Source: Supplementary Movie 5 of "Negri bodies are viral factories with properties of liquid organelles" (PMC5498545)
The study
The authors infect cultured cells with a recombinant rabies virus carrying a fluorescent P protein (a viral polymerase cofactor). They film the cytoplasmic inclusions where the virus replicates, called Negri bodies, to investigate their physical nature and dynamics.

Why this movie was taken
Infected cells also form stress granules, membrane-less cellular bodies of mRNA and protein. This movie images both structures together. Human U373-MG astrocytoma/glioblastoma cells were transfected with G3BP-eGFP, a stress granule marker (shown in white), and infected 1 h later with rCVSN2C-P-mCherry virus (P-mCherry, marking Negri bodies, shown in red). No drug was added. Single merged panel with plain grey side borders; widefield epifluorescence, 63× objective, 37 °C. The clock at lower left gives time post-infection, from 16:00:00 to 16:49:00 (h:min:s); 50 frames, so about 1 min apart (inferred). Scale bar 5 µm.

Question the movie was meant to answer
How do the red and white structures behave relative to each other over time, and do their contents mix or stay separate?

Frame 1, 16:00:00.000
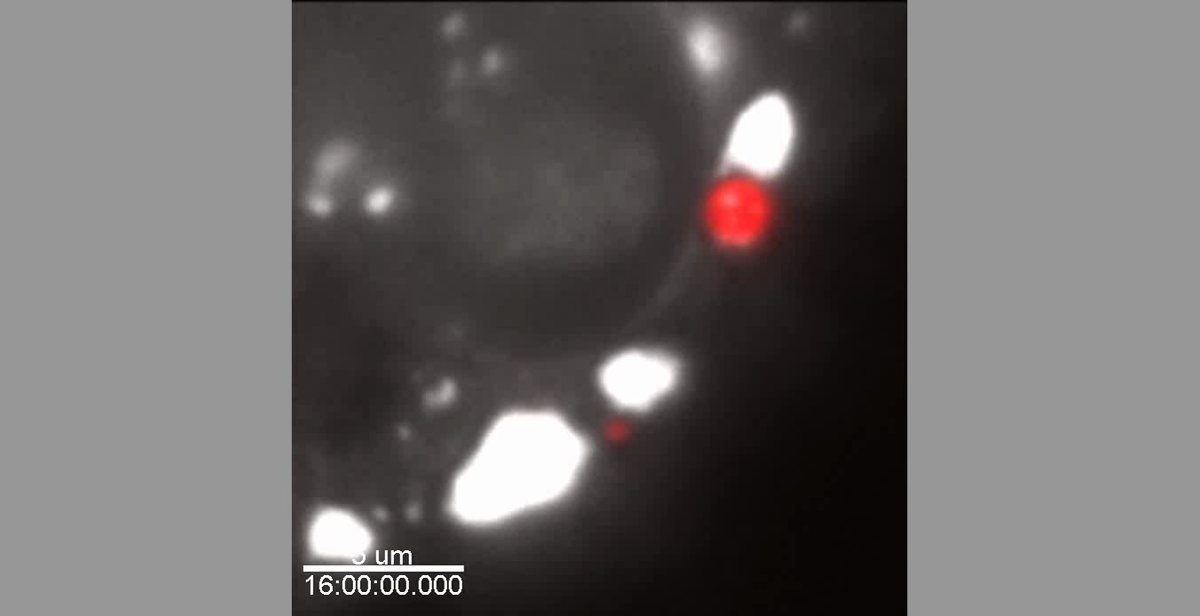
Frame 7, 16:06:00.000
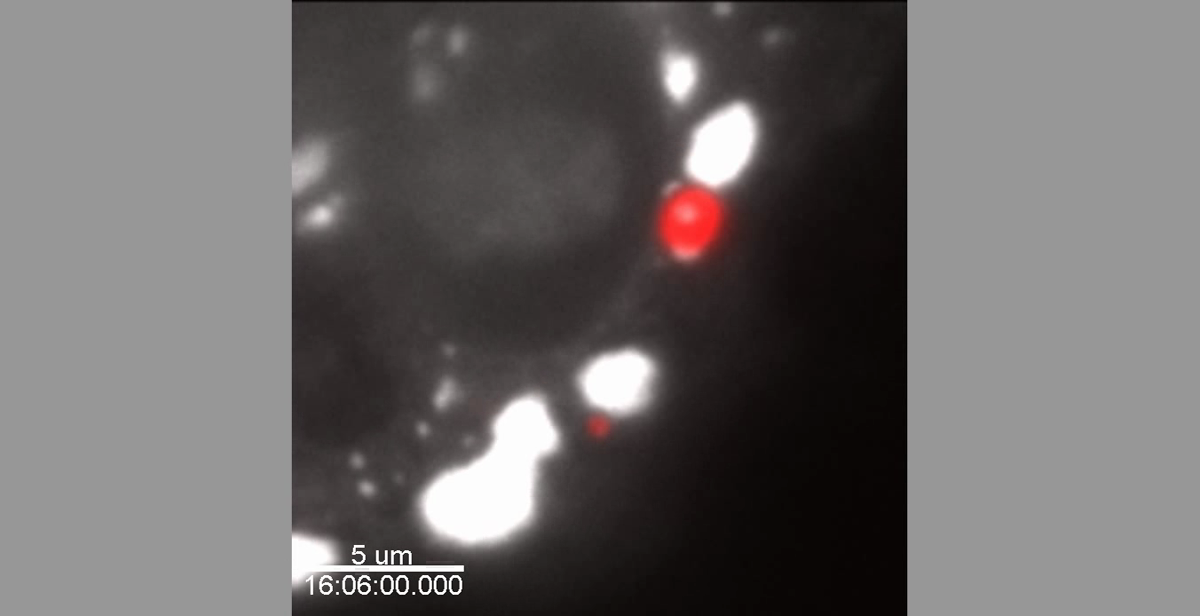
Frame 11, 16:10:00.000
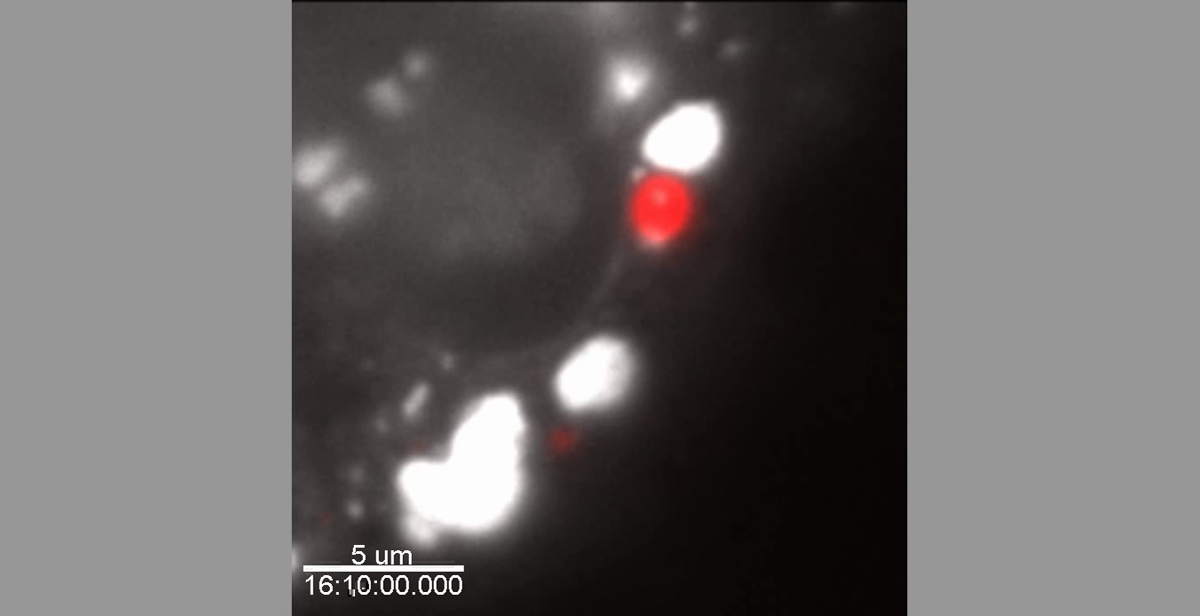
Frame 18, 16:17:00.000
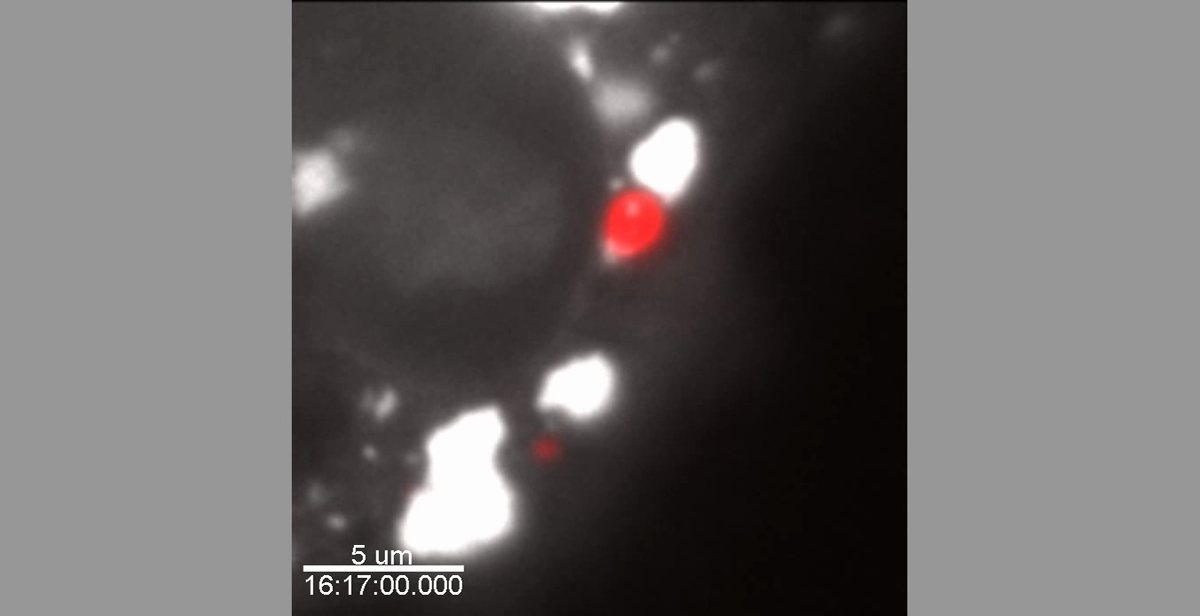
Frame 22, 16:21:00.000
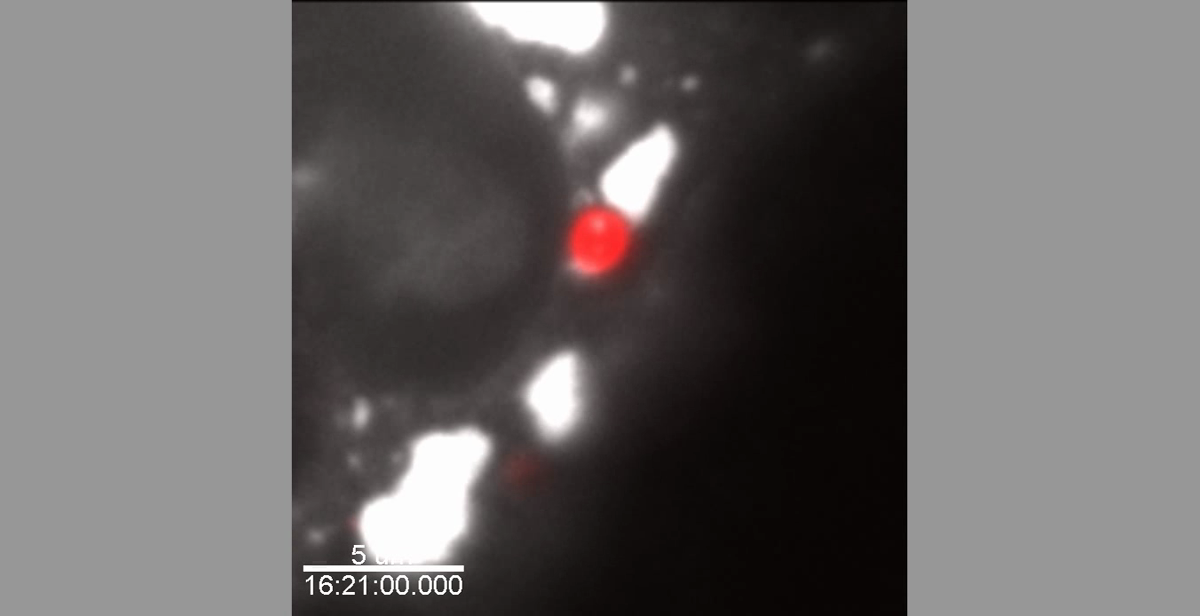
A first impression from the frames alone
A stress granule moves steadily away from the small P-positive body and toward the large Negri body. The notes follow this granule's shape and focus but miss its net migration. By-eye measurements against the scale bar put it about 6.2 µm from the large Negri body at 16:00 (centre to centre), 5.4 at 16:17, 5.0 at 16:28, 3.5 at 16:39 and 2.9 at 16:49. Its distance from the small P body rises from about 1.8 µm to 2.3, 2.8 and 3.9 µm by 16:39. The two P bodies stay roughly 7–8 µm apart until the small one leaves view, so shared cell drift or simple foreshortening does not explain the change. Approach seems about twice as fast after 16:28. Inference: the granule is transported or squeezed along the nuclear margin, or drawn by adhesion or RNA links to the viral body. This could show how a lasting Negri body–stress granule pair forms, rather than only how one persists.

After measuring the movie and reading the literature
Stress granule slides toward a rabies viral factory
In the one infected cell filmed, one stress granule (a store of stalled messages) crept about 3 µm along the edge of the nucleus until it almost touched a rabies virus factory; what moved it is untested.

First, what is missing. This is one granule in one cell. No other movie in the paper labels stress granules, there is no z-stack, and no drug was used, so no cause can be tested. The one test of cause I could run came out mixed.

The motion itself is there. Over 50 frames the granule's distance to the large Negri body falls from 6.13 to 2.83 µm while its distance to a small P-positive body grows from 1.74 to 3.85 µm by 16:39; the viral bodies stay 7-8 µm apart. Five thresholds agree. It is not steady: it pauses in frames 19-30 and then runs about three times faster. Against the nucleus, the Negri body stays within about 1 µm and the granule slides 2.3-3.1 µm along the margin. A rigid tilt would need it 5.5 µm out of plane, which is unlikely though not excluded.

Separation from the small body is less simple. During the first 20 frames both slid together past the nucleus; the parting is mostly later.

I had favoured squeezing by the retracting cell margin. Measured in every frame, the margin supports this only late: in frames 29-50 it thins from 5.5 to 2.5 µm as the granule approaches. In frames 1-29 it widens from 3.7 to 5.5 µm while the granule already gains 1.15 µm. Step-by-step rates do not correlate, and 5-frame rates do so weakly (r 0.21-0.35, p 0.06-0.17). Passive carriage in a cell that is moving and changing shape, with late squeezing, remains my best guess, now 45%.

Is the Negri body the target? Of four granules not already touching it, two approach (this one and a small upper granule), one recedes and one changes little. That count neither shows nor excludes attraction. The granule also nears the upper stress granule just as much, so the target is unidentified. Slow transport along the nucleus is open, at 1-2 nm per second.

The source paper prints this sequence in Fig. 3 but the passages read discuss only proximity and non-mixing; supplementary legends add no granule experiment. The nearest paper, from the same system, reports dynamic granules near Negri bodies in ten cells and suggests past contact (PMC5066959). What is left as new is a single measured approach. Many cells in 3D, with still and moving margins, would be needed.

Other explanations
1. Attraction, adhesion or RNA tether to the NB (about 15%). Count of granules not already touching the NB: 2 of 4 approach (M; and a small upper granule, 5.96 to 4.92 µm in a broken track over frames 10-25, a check, later seen to join the upper granule beside the NB); 1 of 4 recedes (large top granule, 7.59 to 7.87 µm, frames 40-49); 1 of 4 changes little (large lower granule, 10.58 to 9.83 µm, frames 1-28). Four granules in one cell cannot separate this from chance. For: two approach from opposite sides; the upper granule stays 1.96-2.7 µm from the NB; viral mRNA passes to granules (PMC5066959). Against: no bridge seen; M nears the upper granule just as much (8.53 to 4.53 µm).
2. Motor or actin-driven transport along the nuclear margin (about 25%). For: M stays at radius about 6-7 µm while turning 20-28 degrees, and the early motion lacks a squeeze. Against: 0.04-0.11 µm/min, stop-start, shared early with the small P body. No drug or cytoskeletal channel; untested.
3. Tilt or rolling (about 10%). A tilt consistent with the NB-small P shortening (24 degrees) would need M 5.5 µm out of plane, unlikely with all bodies roughly in focus; but M blurs at frames 30-34 and no z-stack exists, and non-rigid rolling is not excluded.
4. Tracking or display artefact (about 5%). Shared drift cancels and thresholds agree.

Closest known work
PMC5066959 (opened at passages; its movies not viewed) is nearest. Same virus, cell line and markers; ten cells imaged every minute for 7 h; granules are highly dynamic, fuse, and in 7 of 10 cells persist near NBs; it suggests the two structures might have been in contact at some point. Left as new: one measured approach of a formed granule to an NB, in a nuclear reference frame.
PMC5498545 (source, opened): same movie, proximity and non-mixing only.
PMC5860793, PMC11281494, PMC10978804: search openings only, not opened; concern inclusion bodies and stress granule proteins or formation, and P-body docking, not approach to a Negri body.

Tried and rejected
- 'Margin retraction drives the whole approach': rejected for frames 1-29, unproven later.
- 'All granules approach the NB': rejected; 2 of 4.
- My earlier statement that only the late phase was tested and other granules do not approach was too simple: the small upper granule does approach.
- First nuclear registration stuck at x = -186 from about frame 31; discarded and repeated.
- Uniform tilt or compression: conflicts with M's changing fractional position.
- Automatic tracking of the small upper granule failed in most frames; only frames 10-25 used, plus viewing.
- Lower large granule clipped after about frame 30 and top granule before about frame 37: not used there.
- Movies 1 and 6 opened as controls: no granule label.
- Margin position is a fixed grey threshold on a display-scaled movie, approximate.

